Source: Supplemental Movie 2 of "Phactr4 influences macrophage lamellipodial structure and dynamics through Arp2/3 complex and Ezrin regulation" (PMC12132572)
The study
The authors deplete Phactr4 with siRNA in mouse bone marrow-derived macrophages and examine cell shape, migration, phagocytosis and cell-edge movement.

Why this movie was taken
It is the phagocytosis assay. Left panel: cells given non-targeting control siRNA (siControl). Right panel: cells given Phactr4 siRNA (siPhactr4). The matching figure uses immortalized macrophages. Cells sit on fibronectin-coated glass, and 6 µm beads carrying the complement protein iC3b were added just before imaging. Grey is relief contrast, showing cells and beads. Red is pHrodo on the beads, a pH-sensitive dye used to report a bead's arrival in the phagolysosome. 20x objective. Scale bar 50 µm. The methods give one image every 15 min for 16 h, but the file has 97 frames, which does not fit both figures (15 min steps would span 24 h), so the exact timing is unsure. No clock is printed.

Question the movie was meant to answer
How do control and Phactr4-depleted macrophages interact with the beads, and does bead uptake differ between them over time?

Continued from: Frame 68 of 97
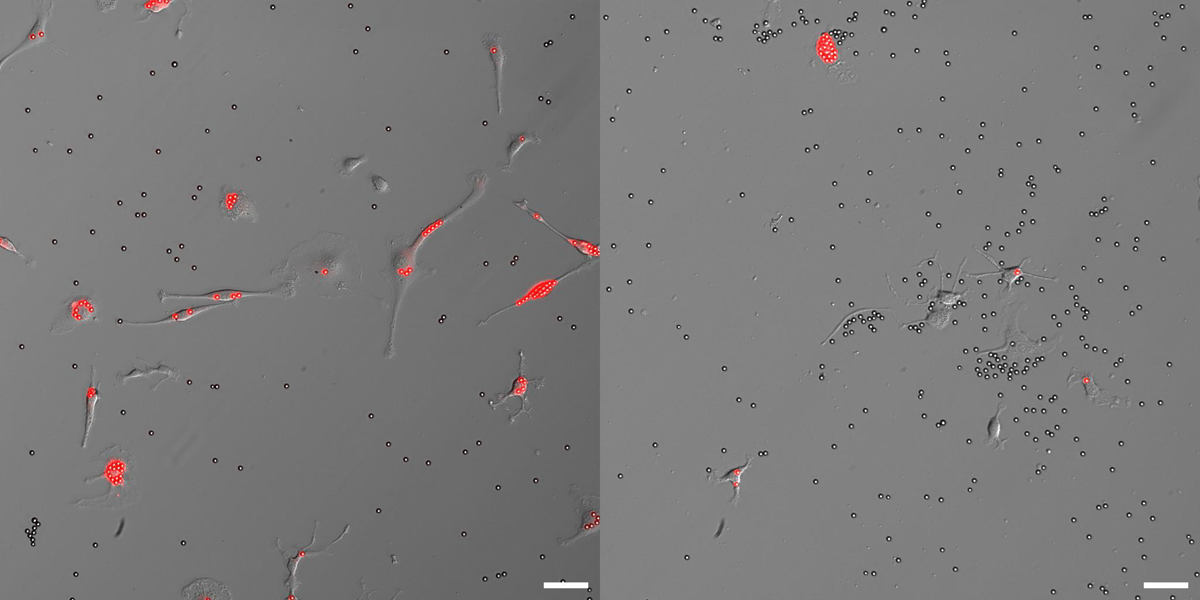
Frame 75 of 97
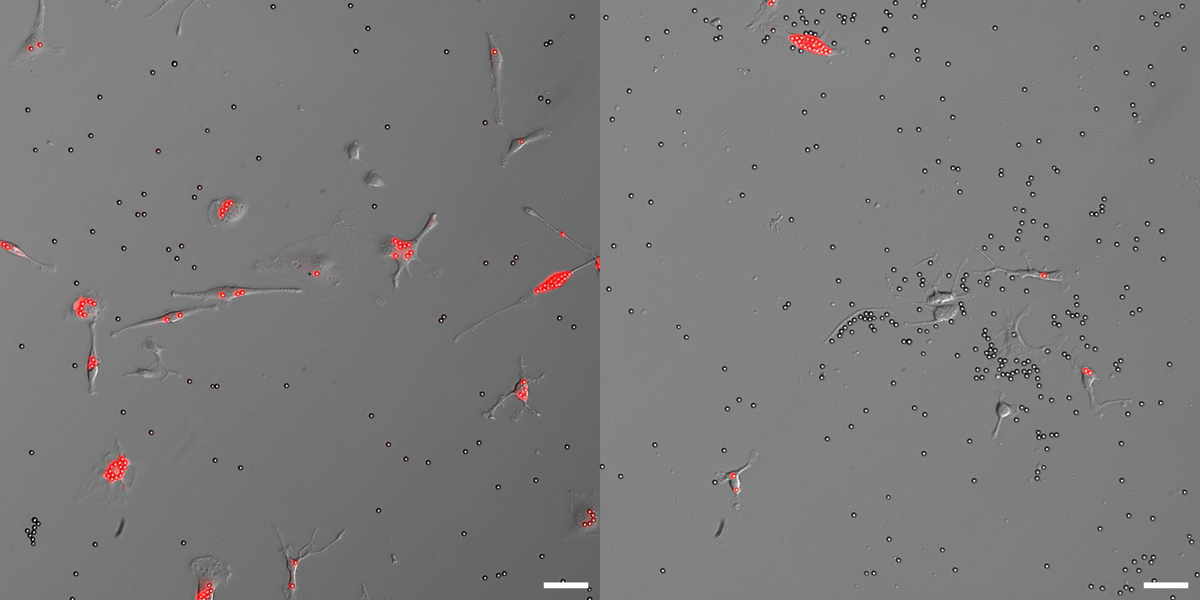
Control macrophages are mainly reorganising cargo they already hold. The broad central cell abandons its two-ended shape: side protrusions appear by frame 70, both long arms shorten sharply by frame 73, and its row of pHrodo-bright beads joins the others in a compact, star-shaped body by frame 75. The beads gather as the arms shorten, so actomyosin contraction probably helps collect phagosomes, with or without dynein. This is redistribution, not a burst of uptake.

Among Phactr4-depleted macrophages, the thin cell that recently acidified one bead now holds two, while extending a long process: its thin front covers a dark bead at frame 70, the bead is bright at frame 71, and it joins the first by frame 75. A bead-positive cell also enters from the upper edge, having acidified its cargo out of view. The heavily loaded upper-edge cell spreads a veil over nearby beads and shows faint beads there at frames 74 and 75, so it is still taking up more. The radiating cell elongates and its bright bead moves with it, as expected of an internal phagosome. These cases strengthen inefficient uptake over a complete block. The large central crowd spreads into an arc around a thin cell, perhaps pushed by its membrane, yet stays dark.

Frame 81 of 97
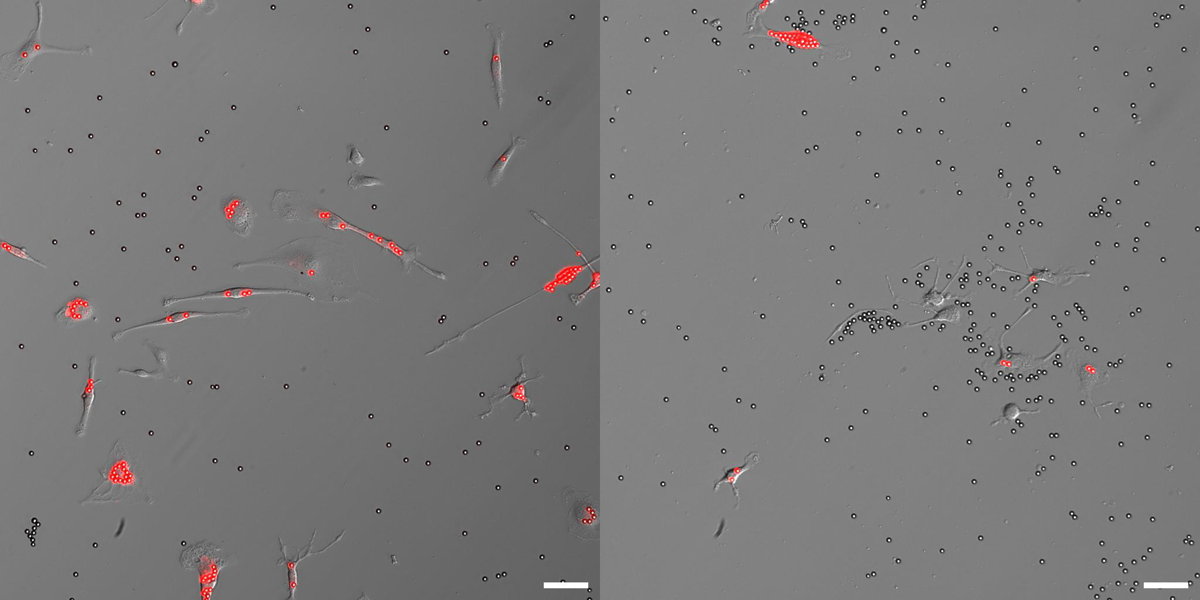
The bead crowd around the Phactr4-depleted cells now yields an uptake event. The thin cell lying among these beads has no pHrodo-bright bead at frame 76, shows one at frame 77, and has two side by side near its body by frame 78. Once started, brightening takes a frame or two, much as in many controls, so the acidifying machinery itself works. The rare step probably depends on actin: firm binding, cup formation or closure, or clearance of the actin coat, which in HL60 cells must disappear before complement phagosomes fuse with lysosomes (PMC7744523). A phagosome waiting for that last step would also stay dark and then brighten quickly. Most surrounding beads remain dark and keep changing places, which fits loose contact more than enclosure, so completion is still rare per contact.

The broad control cell quickly reverses its contraction. Its star-shaped body repolarises by frame 78 and stretches into a long spindle by frame 81, stringing its bright beads into a row. Phagosomes gathered centrally are therefore not fixed there. A smaller loaded spindle extends a process by frame 77, then its body and beads follow. Neither change is clear new uptake.

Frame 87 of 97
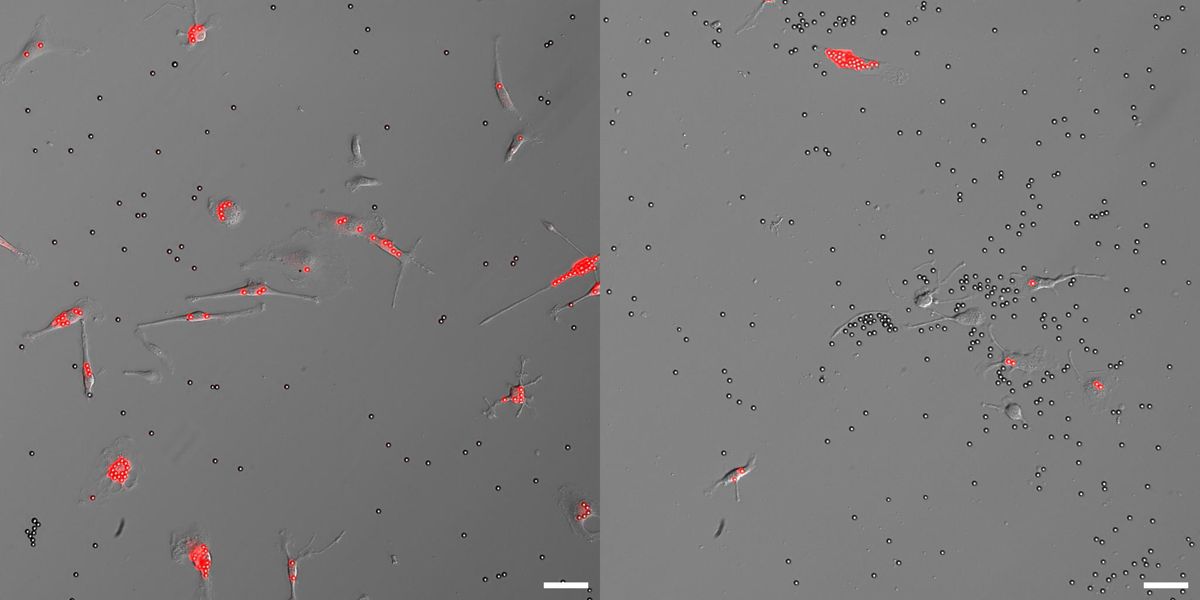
Control macrophages are still capturing beads late in the movie. The sheet-like cell with the compact ring of cargo has a dark bead against its outer margin at frame 83; a trace of pHrodo appears at frame 84 and rises slowly to frame 87, while the bead remains peripheral. This again places early acidification before inward transport, and it shows that the rise is not always quick in controls. Nearby, a slender spindle carries a dark bead along with its body without acidifying it, so tethering without completed uptake is not unique to depletion; the difference is probably in how often contacts progress.

The row of bright beads in the broad control cell separates into two loaded bodies by frame 83, yet a thin strand still links them through frame 86 and they close up again by frame 87. One overstretched cell is the simplest reading, though two touching cells cannot be excluded.

Among Phactr4-depleted macrophages, the heavily loaded upper-edge cell compacts and crawls away from nearby beads, then elongates again, so its load does not prevent migration. The recently positive thin cell retains two bright beads, but the crowd stays dark and no further cell clearly acidifies one.

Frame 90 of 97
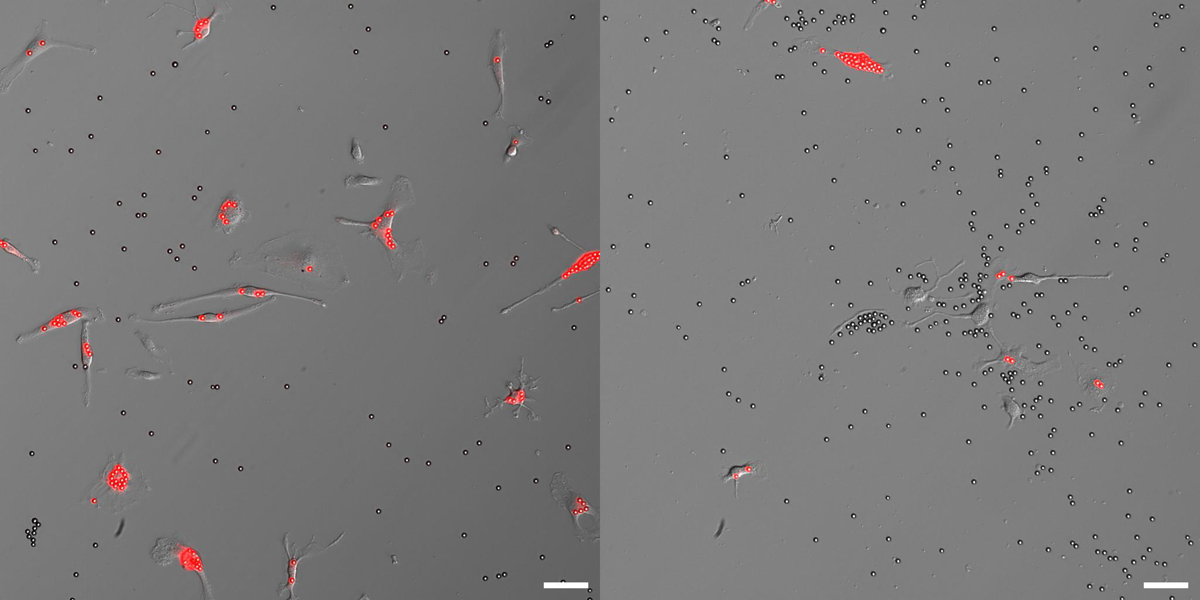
Control macrophages are still taking up beads. The two loaded bodies draw together into one three-armed form by frame 90, which favours a single stretched cell, and as it spreads a new sheet it covers a long-free bead that is faint at frame 88 and bright by frame 89. A neighbouring loaded spindle does the same with a bead at its rear process, faint at frame 89 and brighter as it moves inward at frame 90. In the slender spindle, by contrast, a still-dark bead stays against the body as the cell moves; it is held but not processed. The sheet-like cell's margin bead brightens further while still peripheral, so inward transport can lag well behind acidification.

Among Phactr4-depleted macrophages, the radiating cell beside the crowd elongates and captures two beads at its crowd-facing tip: they are faint at frame 89 and bright at frame 90, giving it three. The upper-edge cell also takes up a bead through a thin veil at its trailing end, faint at frame 88 and bright by frame 90. Uptake after depletion is thus continuing, in cells that have already succeeded once. The arc of beads stays packed and dark.

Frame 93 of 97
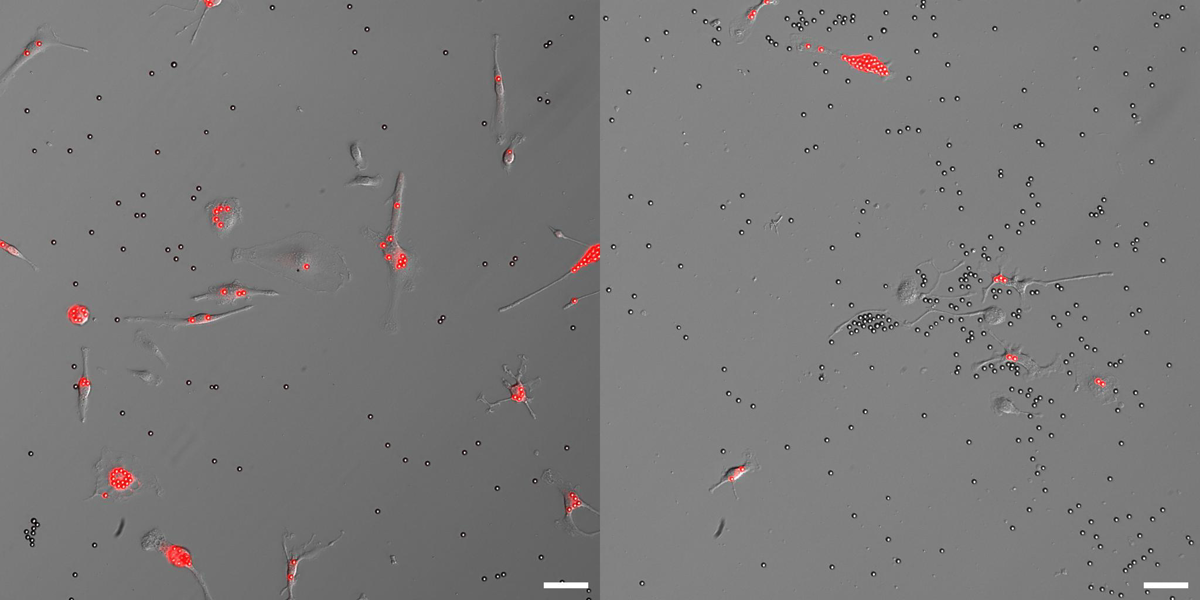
A loaded control macrophage now gives up its spread shape: a spindle touched by the process of the cell below it draws in its ends by frame 92 and is a sphere packed with pHrodo-bright beads by frame 93. Mitotic rounding is likely, since two bead-free controls rounded this way, but detachment or death is possible. Its beads keep their signal, so the phagosomes have stayed acidic. In the sheet-like cell, the bead that acidified at the margin has moved closer to the compact ring, so the delayed inward transport now appears to be under way. The three-armed form withdraws its side arm and becomes one long body with scattered beads, favouring a single stretched cell.

Among Phactr4-depleted macrophages, the heavily loaded cell captures another bead at its trailing end: a free bead lies under the thin veil with a trace of pHrodo at frame 92 and is bright at frame 93, behind the one acidified just before. So the two beads strung along this end are new cargo on its way in. The radiating cell gathers its three bright beads at the end of its body. Several central cells look more compact or rounded, showing that cell shape still changes, but their bead crowd stays dark.

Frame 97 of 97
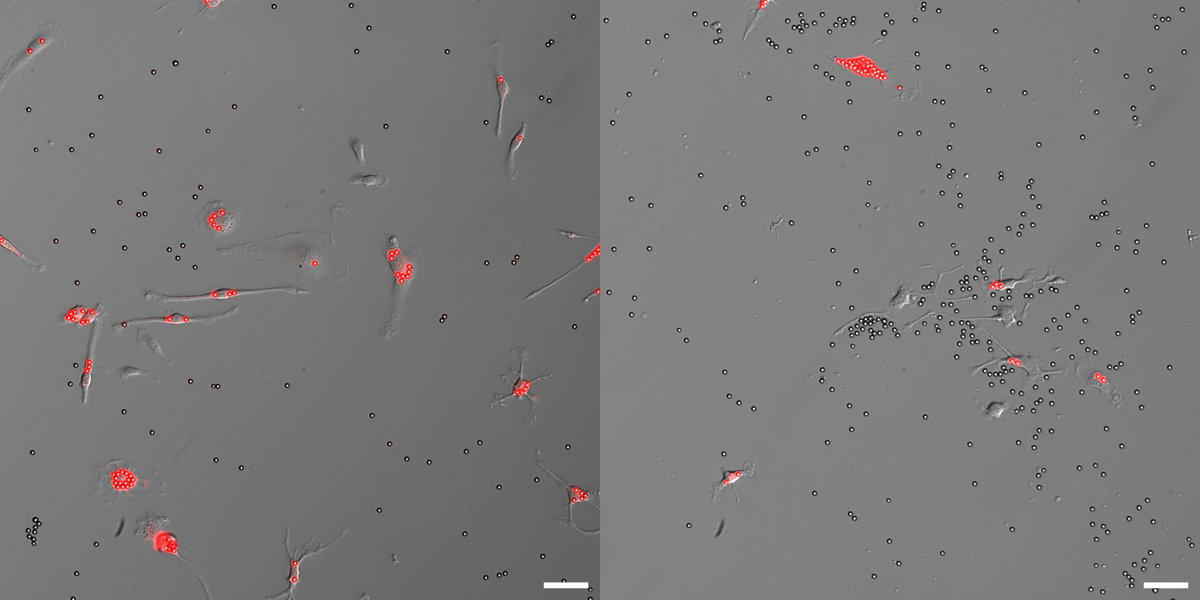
The rounded control macrophage is dividing and sharing out its cargo. The sphere splits into two bead-filled lobes by frame 95 and begins to spread by frame 97, with several bright beads in each part. This favours mitosis over death or detachment, and division would dilute bead load per cell without any beads being lost. In the sheet-like cell, the late-acidified bead joins the ring by frame 95, completing its inward transport. The slender spindle leaves behind the dark bead it had carried for many frames, which lies free by frame 96, so that bead was probably tethered outside and never enclosed. Another spindle's process reaches a dark bead that gains faint pHrodo only at frame 97, possibly a new uptake.

Among Phactr4-depleted macrophages, the heavily loaded cell draws its two new beads into the main mass by frame 96. It also spreads a broad veil from its opposite end; a dark bead lies under this veil at frame 96 and is bright at frame 97, another rapid uptake. The rounded central cells re-extend arms, so they remain alive and motile, yet their crowd stays dark. Overall, depletion makes completed uptake rarer in most cells here, without abolishing it or slowing the successful events seen; the failing step remains unresolved.

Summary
Macrophages find iC3b-coated beads by crawling and extending processes. They bind them, probably through complement receptor 3, enclose them using actin, and acidify the phagosome, which brightens pHrodo. Times are approximate, at 10–15 min per frame; 97 frames at 10 min would span exactly the stated 16 h.

Control cells began early: one spindle brightened beads by frame 3 and held more than a dozen by frame 12 (about 2–3 h). By frame 37 (6–9 h) most control cells carried bright beads. Later they mostly moved and rearranged this cargo while still crawling and reversing, with continued new uptake (frames 58–59 and 83–90). Three control cells apparently divided (frames 1–5, 58–70 and 92–97).

Phactr4-depleted cells kept narrow, branched arms, as they also do in the bead-free migration movie, and stayed active, but beads crowded around the central group remained mostly dark. One upper-edge cell loaded early, from frame 11, with more than ten beads by frame 24, and kept adding beads to frame 97. A cell mostly outside the field showed a bright bead at frames 18–21. Other cells acidified beads only later: the isolated cell at frame 44 (7–11 h), then central cells at frames 59, 64 and 77 (10–19 h).

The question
The movie answers partly. Acidified uptake clearly differs in these two fields: at frame 37 most control cells hold pHrodo-bright beads, but only one of about nine depleted cells visibly does. Bead supply does not explain this, because from frame 12 on the depleted field holds about three times as many dark beads. By frame 97 about six of nine depleted cells are positive, usually with one to four beads, and most of the bright signal lies in the upper-edge cell. So uptake is rarer and later to begin, not abolished. The interaction also differs: controls bring beads to the cell body, whereas depleted cells sit among dark crowds. Those crowd beads keep changing places about as much as beads far from cells, so many are probably loosely gathered outside. The failing step stays unresolved, since pHrodo cannot separate binding, enclosure and acidification, and loss of the actin coat before lysosome fusion is another actin-dependent candidate (PMC7744523). Free beads glow faintly only in the control field, so weak signals cannot be compared between panels. Free beads also rest more steadily on the glass there, which may help controls engage them. One field per condition, few depleted cells and unknown knockdown per cell limit generality.

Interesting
1. Control phagosomes can acidify at the periphery before moving inward (frames 25–33; frames 83–95), and a depleted cell does the same (frames 58–63). Lysosomes or proton pumps may therefore act locally, with transport following separately. Confidence is fairly high for the order, low for the mechanism. Test: image labelled lysosomes and a membrane marker at short intervals, with and without dynein inhibition.

2. A bead-filled control cell rounds and splits, leaving bright beads in both lobes (frames 92–97). Division may dilute phagocytic load and bias per-cell counts. Confidence is fairly high for the split, moderate for full separation. Test: track longer with a chromatin marker and count beads in each daughter.

3. Depleted cells are heterogeneous, yet their successful events are fast: a bead goes from first contact to bright in one or two frames (frames 43–44, 58–59, 63–64, 96–97), as in many controls, while some control beads brighten slowly (frames 83–89) or are carried dark and then dropped (frames 81–96). Uneven knockdown, or a low chance per contact of starting binding or cup formation, could explain this. Confidence is moderate for the pattern, low for the cause. Test: measure Phactr4 in each cell, stain outside beads without permeabilising, image actin at cups and on phagosomes, and rescue with wild-type or with actin- or PP1-binding mutants.

